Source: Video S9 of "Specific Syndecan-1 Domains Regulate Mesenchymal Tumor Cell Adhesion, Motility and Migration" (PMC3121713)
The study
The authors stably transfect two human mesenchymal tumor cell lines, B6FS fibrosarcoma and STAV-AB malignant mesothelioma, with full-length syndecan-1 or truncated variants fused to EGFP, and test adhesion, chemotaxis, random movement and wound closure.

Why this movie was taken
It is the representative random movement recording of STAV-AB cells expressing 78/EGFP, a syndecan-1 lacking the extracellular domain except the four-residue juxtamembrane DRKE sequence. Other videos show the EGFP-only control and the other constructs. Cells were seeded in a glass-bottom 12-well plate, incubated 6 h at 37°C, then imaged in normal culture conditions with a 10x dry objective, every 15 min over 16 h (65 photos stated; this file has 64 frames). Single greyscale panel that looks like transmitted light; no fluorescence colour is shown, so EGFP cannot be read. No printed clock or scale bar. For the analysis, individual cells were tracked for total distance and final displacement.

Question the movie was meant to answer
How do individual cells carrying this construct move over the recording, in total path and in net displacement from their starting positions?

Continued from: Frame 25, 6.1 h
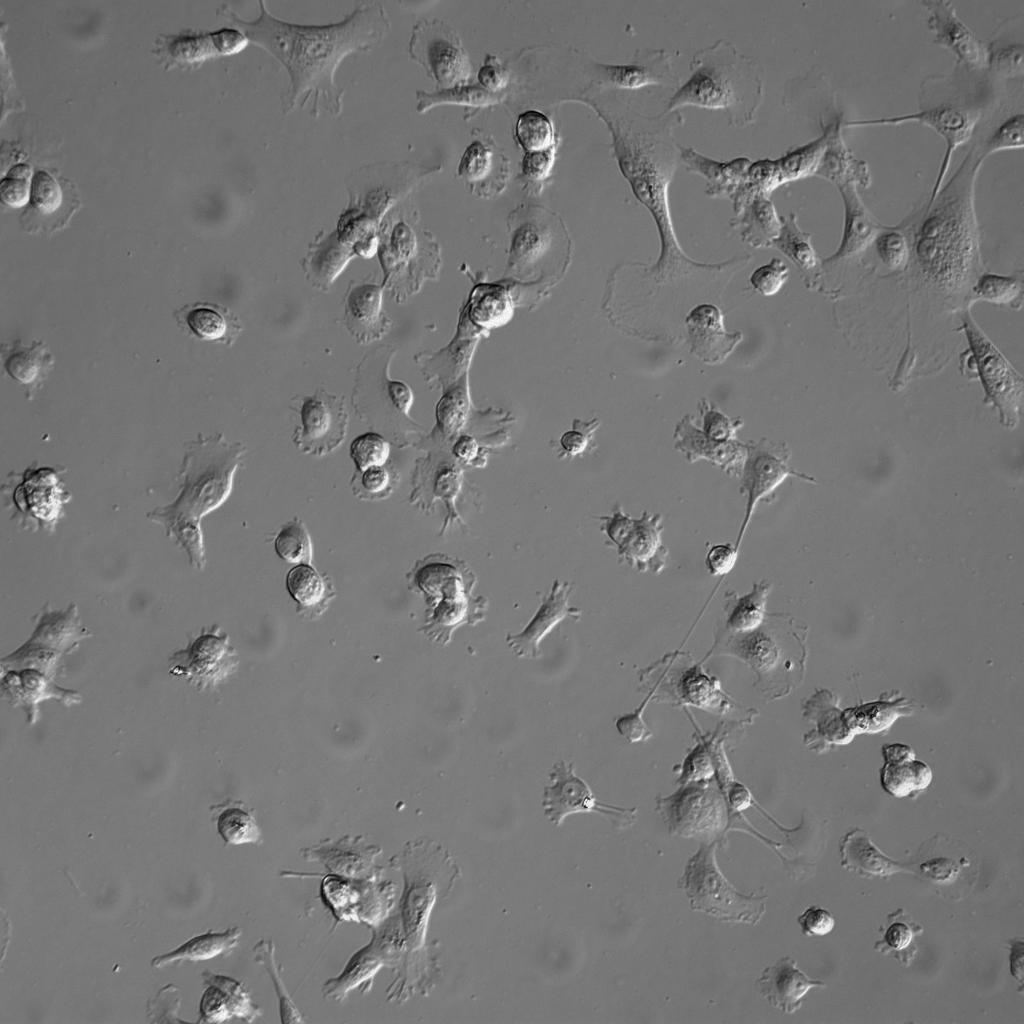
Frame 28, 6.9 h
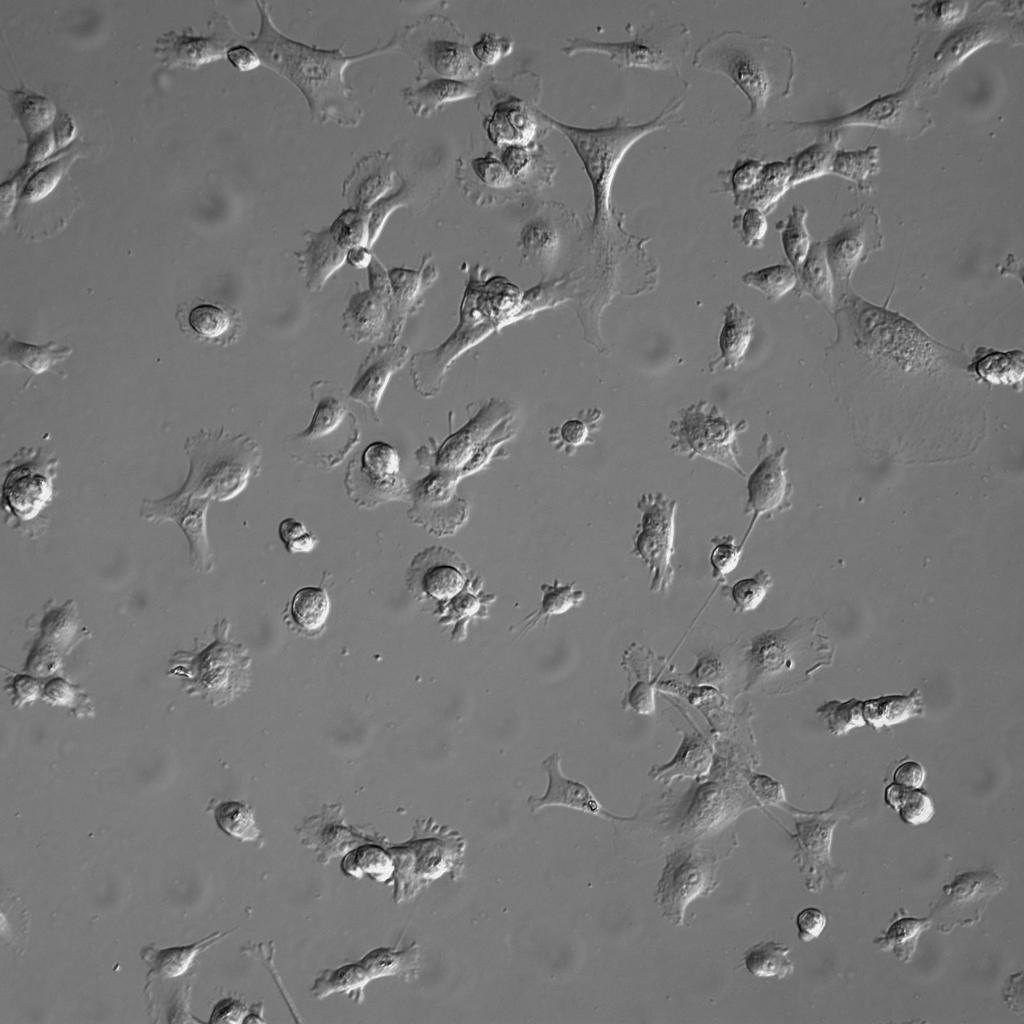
Cells are breaking old contacts and turning them into movement, but many soon meet new neighbours, which limits their free runs. The big flat cell, which had joined the big cluster only about an hour earlier, withdraws from the webs that held it and turns away behind a very wide lamella, carrying its two nuclei about three rounded-cell diameters; released tension and forward protrusion become true displacement, and the cluster parts into two chains.

The large cell beside the central group loses the sheet between its upper arms, leaving a taut concave edge. Its body nevertheless shifts sideways and toward those arms, while its stalk narrows and its lower lamella swings to meet the central group, so the tug-of-war persists; a fresh ruffle is opening on its flank by 6.9 h. A small cell touches the lower lamella by 6.3 h, points its front away by 6.6 h and separates by 6.9 h, as expected of contact inhibition, though one encounter is not proof.

Lower right, two tethered cells part, but each joins another neighbour. The long cell's knob finally inches upward along its thread. One cell of a separating pair rounds into a smooth sphere by 6.3 h and splits into two equal bodies by 6.6 h, most likely mitotic rounding followed by cleavage.

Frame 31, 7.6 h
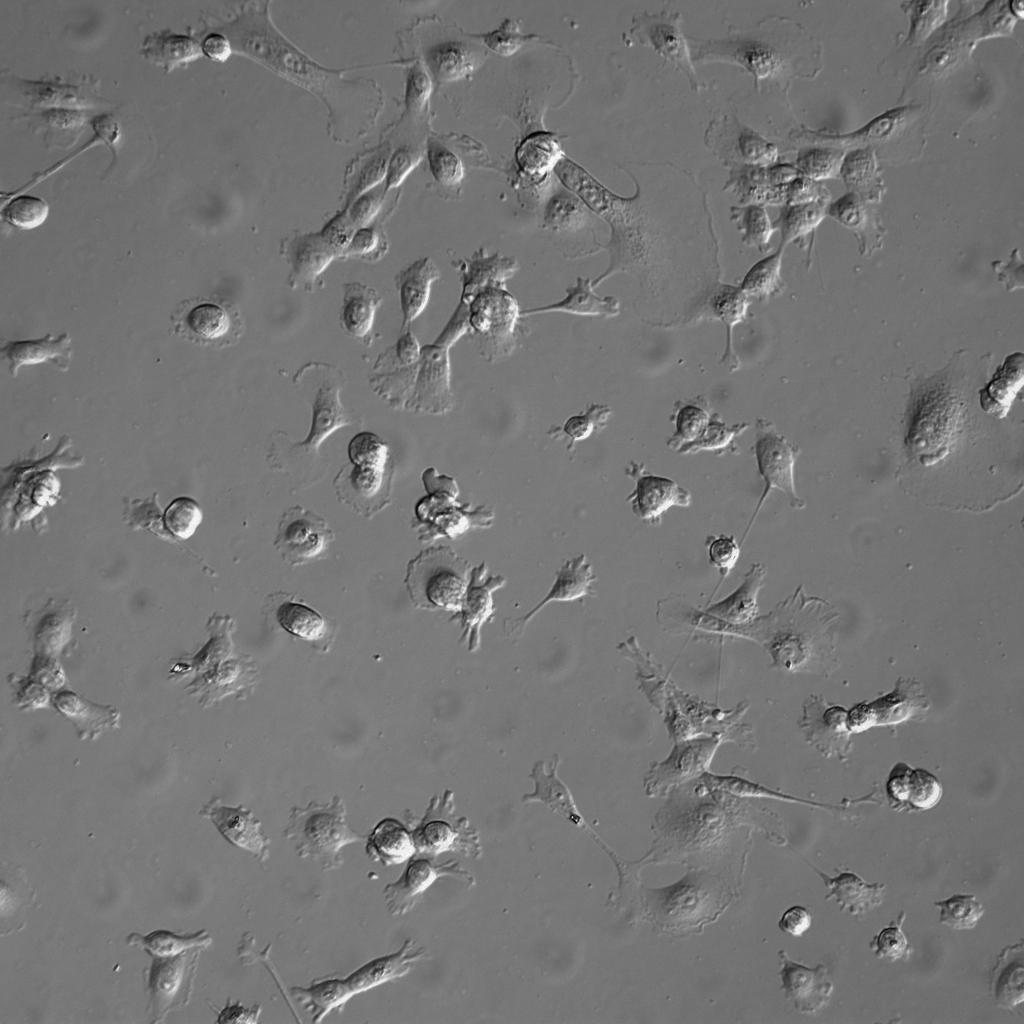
Protrusion now wins in the big cells, while several smaller ones lose their spread. The large cell beside the central group ends its tug-of-war: the flank ruffle seen at 6.9 h opens into a broad lamella by 7.1 h as both upper arms collapse, then widens until its edge reaches the right-hand group by 7.6 h. This repeats its crosswise repolarisation of 3.6 to 4.3 h, and again the flank was protruding before the ends let go, so a new side front may help to dissolve the old ends. Its body stays beside the refractile cluster, so front expansion outpaces displacement.

The big flat cell, by contrast, loses its tail by 7.1 h and carries its nuclei well along behind its lamella. The two chains it left behind draw into one compact group.

The three-armed pair on the left contracts, and one cell becomes a smooth sphere from 7.4 h beside its still-flat partner. The two bodies that split at 6.6 h are meanwhile flattening together within one ruffled skirt. An elongated central pair bunches into refractile, blebbing bodies by 7.1 h, which could be adhesion loss or early death. Lower right, two tethered cells part and contract.

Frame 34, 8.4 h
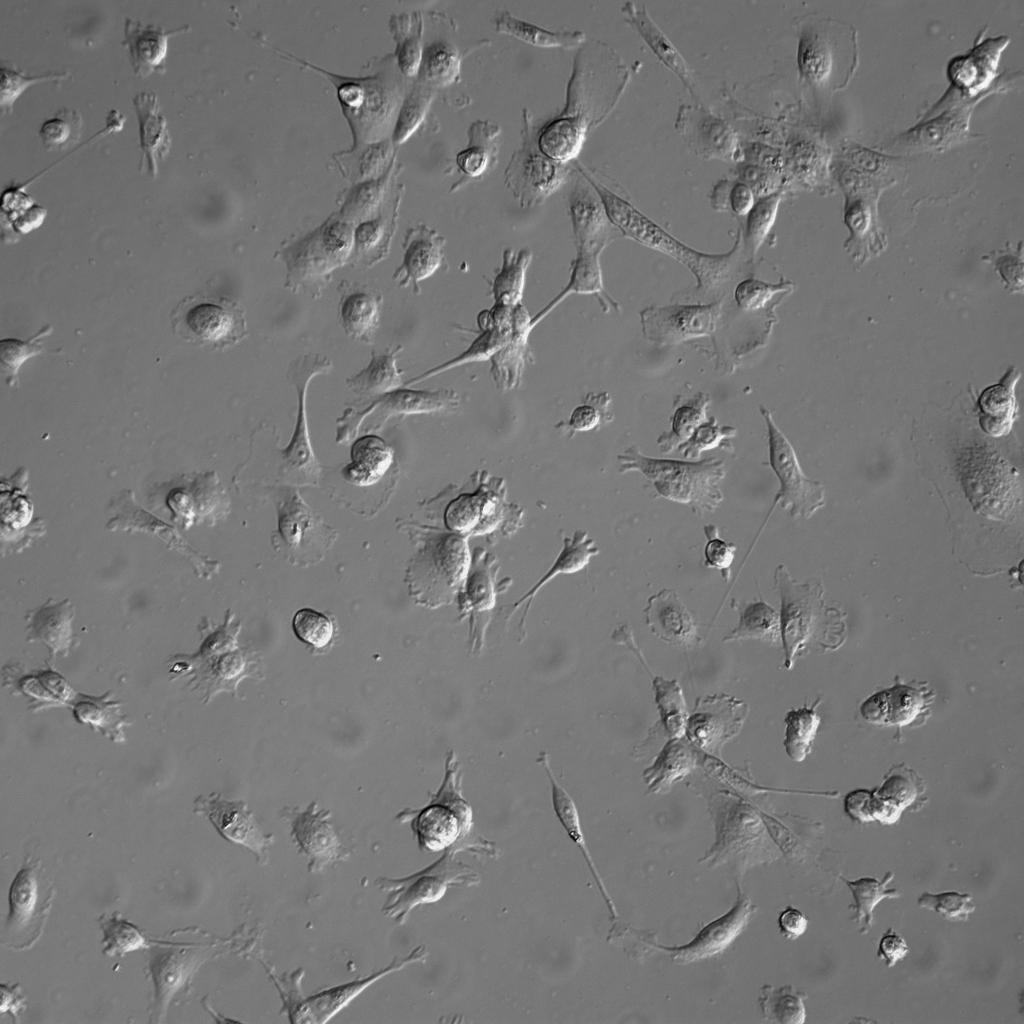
Contraction now catches up with protrusion, so broad fronts shrink while cell bodies advance. After its lamella reaches the right-hand group, the large cell beside the central group draws its sheet into concave arcs by 7.9 h and becomes a spindle by 8.4 h. Its nucleus moves toward the contact while its rear thins. Contact may have curbed actin assembly at the edge, but did not reverse the crawl; myosin probably pulled the body forward against adhesions still held there. Two cells leave the right-hand group's lower tip and spread onto substrate the lamella vacated. The big flat cell continues away from that group, one of the clearer cases of net displacement.

Division interrupts some tracks. The smooth sphere on the left, round for about half an hour, splits into two lobes at 7.9 h and begins to flatten as two bodies by 8.4 h. The pair that split at 6.6 h has respread as two adjoining cells with a boundary between them and a nucleus in each, so that cell did divide. The bunched central pair instead respreads undivided, favouring temporary adhesion loss over death. Lower right, the ring-shaped sheet parts and its lower cell becomes a crawling crescent, while a chain member separates but stays compact.

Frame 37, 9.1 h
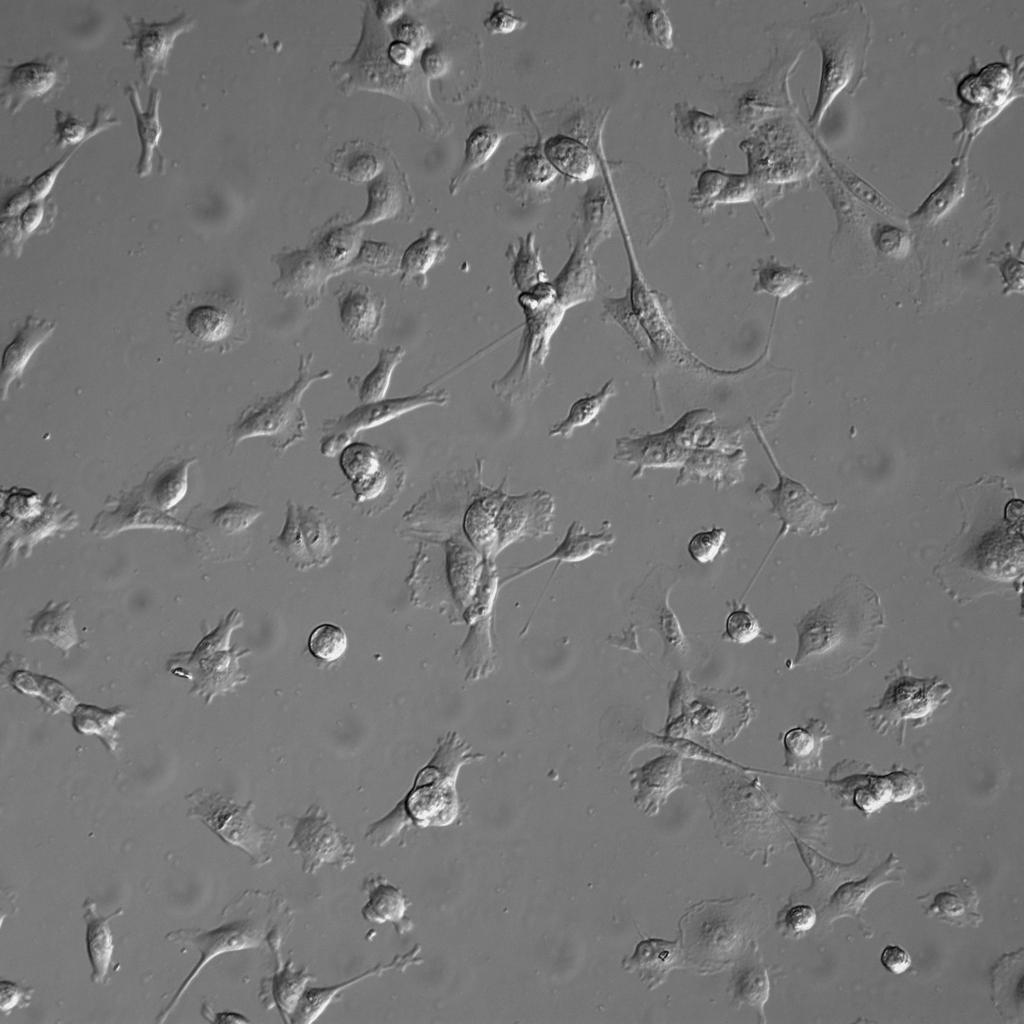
Rear release now sets how far each front gets. The large cell beside the central group detaches from the right-hand group by 8.6 h and turns, extending a broad, very thin lamella into open substrate. Its nucleus advances behind that front by about four rounded-cell diameters, with almost no field drift, but its rear stays anchored near the refractile cluster and is drawn into a long, thin tail. The front that met the group was given up about an hour after contact. Contact inhibition fits, as does simple loss of adhesion there. A smaller flat cell crawls up alongside it, so meeting another cell does not always repel.

On the left, the two bodies from the 7.9 h split flatten side by side by 8.6 h and move apart as separate cells by 9.1 h: a completed division whose daughters resume crawling in little more than an hour.

Lower right, the slender bipolar cell loses its upper process and its body moves along the opposite one, reaching the former crescent by 9.1 h. The crescent meanwhile spreads into a disc and barely moves, probably because its protrusion lost polarity.

The central group's left arm thins to a thread while its right-hand neighbour is pulled in, suggesting unequal anchorage under shared tension. Upper left, the chain splits.

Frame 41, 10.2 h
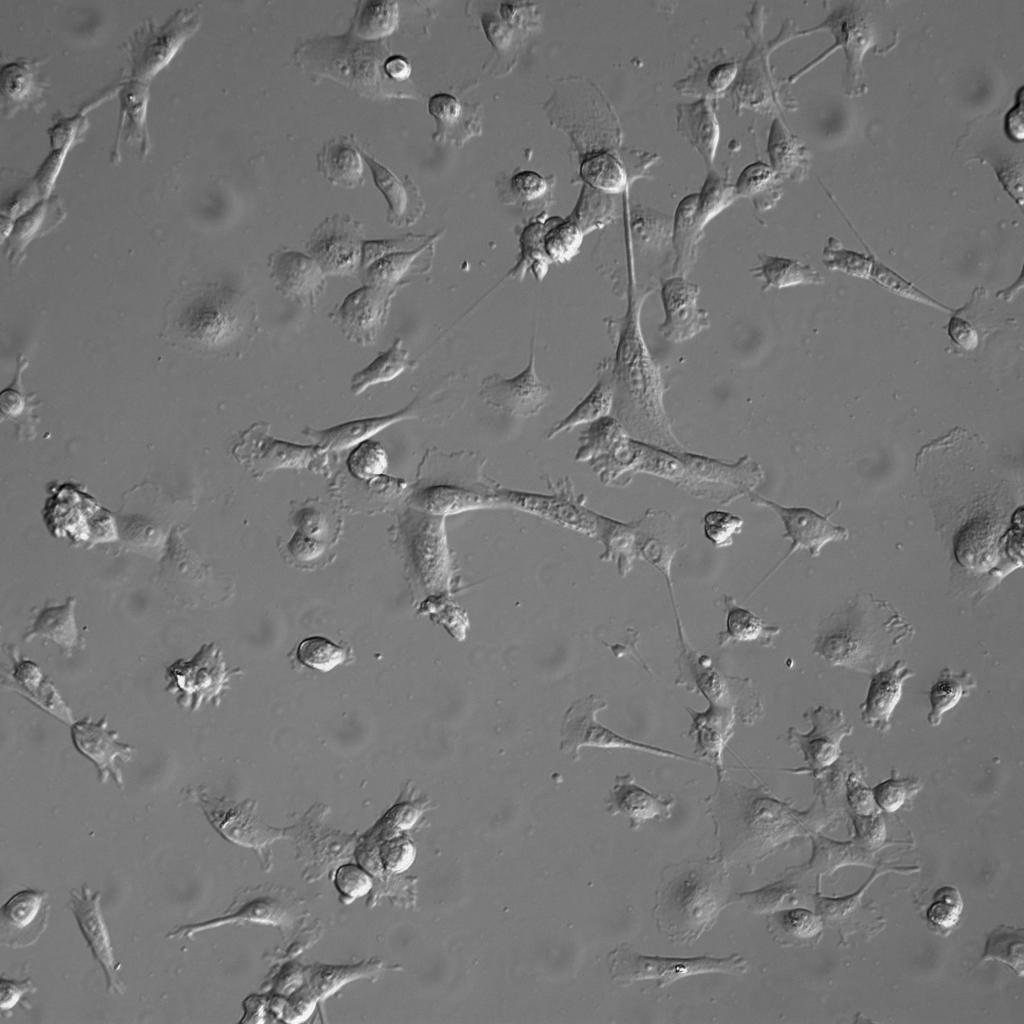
The large cell beside the central group keeps converting protrusion into displacement, although its rear has still not released. It gives up the arc linking it to the small upper cell, advances its front against the flat cells below by 9.7 h, and narrows there into a wedge. Its nucleus follows by well over field drift while the tail stays anchored, so myosin is probably pulling the body forward from adhesions at the front. The smaller flat cell that had joined it seems to slip past and separates on the far side by 9.9 h.

In the central group, a cell body rounds back into the refractile cluster while its fan-shaped foot stays spread on a thinning thread. Strong adhesion there probably outlasts the contraction.

Below, the group stretches into an L with taut edges. A slender cell crawls up and joins its right end by 10.2 h, trailing a long tail: real displacement that again ends in contact. A nearby cell, a smooth sphere from 9.4 h, splits into two equal, blebbing halves by 9.9 h, the symmetry and timing of the earlier divisions; the halves then close into one compact mass, so whether cleavage finished is unclear.

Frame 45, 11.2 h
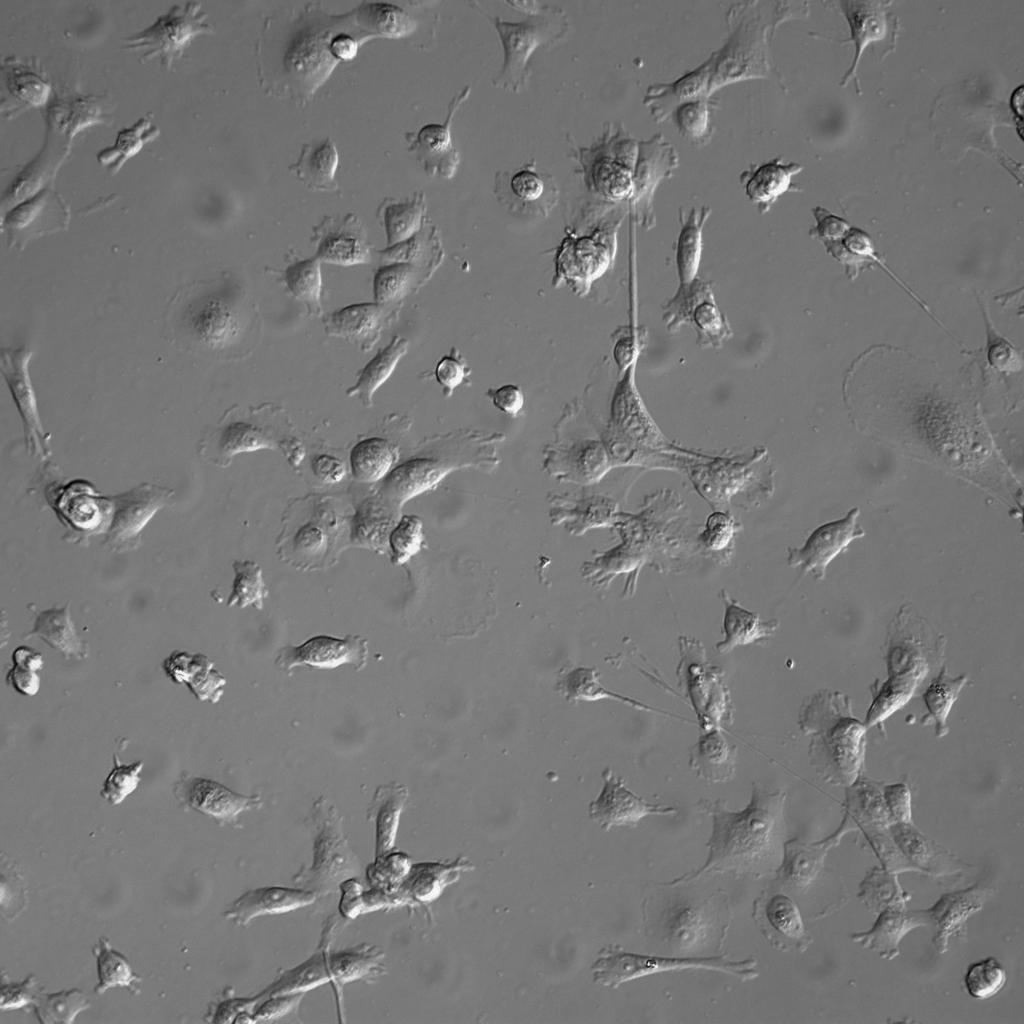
Cells are losing tethers in quick succession, and a freed cell may shorten in place, round up or travel. The L-shaped group snaps by 10.4 h, briefly leaving a retraction fibre between its halves. The right half recoils into a many-armed clump and then ruffles outward on the spot, while the left half bunches and sends a new front to the right. Stored myosin tension probably drives the recoil, and fresh actin assembly the respreading.

The fan below the central group loses its thread by 10.4 h and rounds by 10.9 h, so it was probably a cell in its own right, though a torn-off fragment is possible; my claim of strong, lasting adhesion there looks wrong.

The large cell's nucleus edges forward as its front narrows, its tail still anchored. A small cell crawls the opposite way along its flank to the tail base. At the right edge, the big flat cell, recognisable by its two nuclei and now very flat, has turned around: its nuclei come back about three rounded-cell diameters along the outward track behind a broad lamella.

Two smooth spheres split into equal lobes: one at lower left by 10.7 h, and a larger one at the lower-right edge by 10.9 h that closes up again by 11.2 h. Both look like cleavage, though daughters are not yet resolved.

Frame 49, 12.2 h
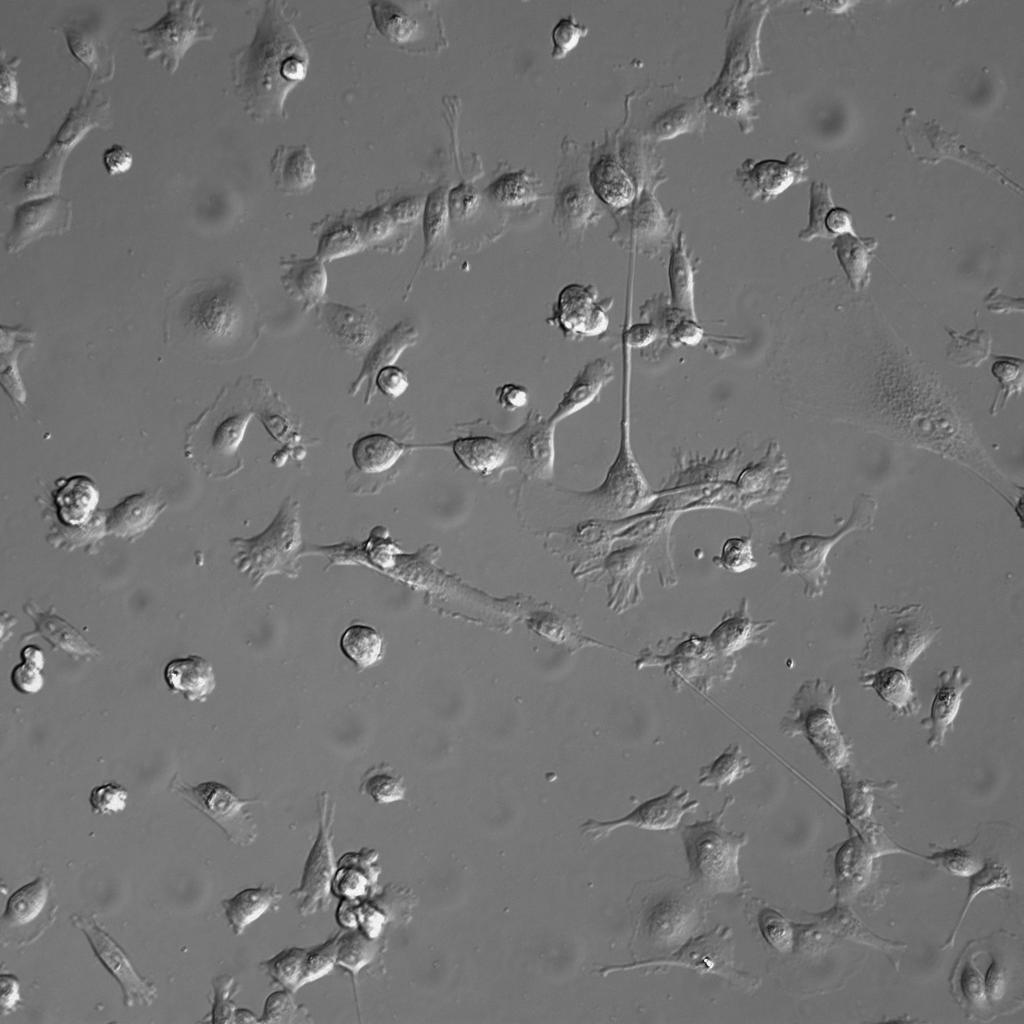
Cells keep travelling by exchanging neighbours, and rear release still limits the largest one. The large cell carries its nucleus farther toward the clump below while its tail, still held in the refractile cluster, lengthens; debris barely shifts, so this is true displacement. The smaller flat cells on its flank turn upward by 11.9 h, then separate and join a central-group cell by 12.2 h, so sharing an edge did not commit them to following it.

The compact ring opens between 11.4 and 11.9 h as a stretched link to its lowest cell parts, leaving a thin tail. Incoming cells extend it into a row nearly reaching the refractile cluster. Below the central group, a broad thin lamella narrows into a long strap after meeting a small cell, probably as tension aligns its actin.

At the lower-right edge, the sphere that split at 10.9 h flattens as two bodies with a dividing line between them by 11.7 h and two spindle-shaped cells within one wide skirt by 12.2 h. The sequence of rounding, equal cleavage and respreading as two cells makes this a division, with the daughters still joined at their margins. A bipolar cell elsewhere rounds by 11.9 h.

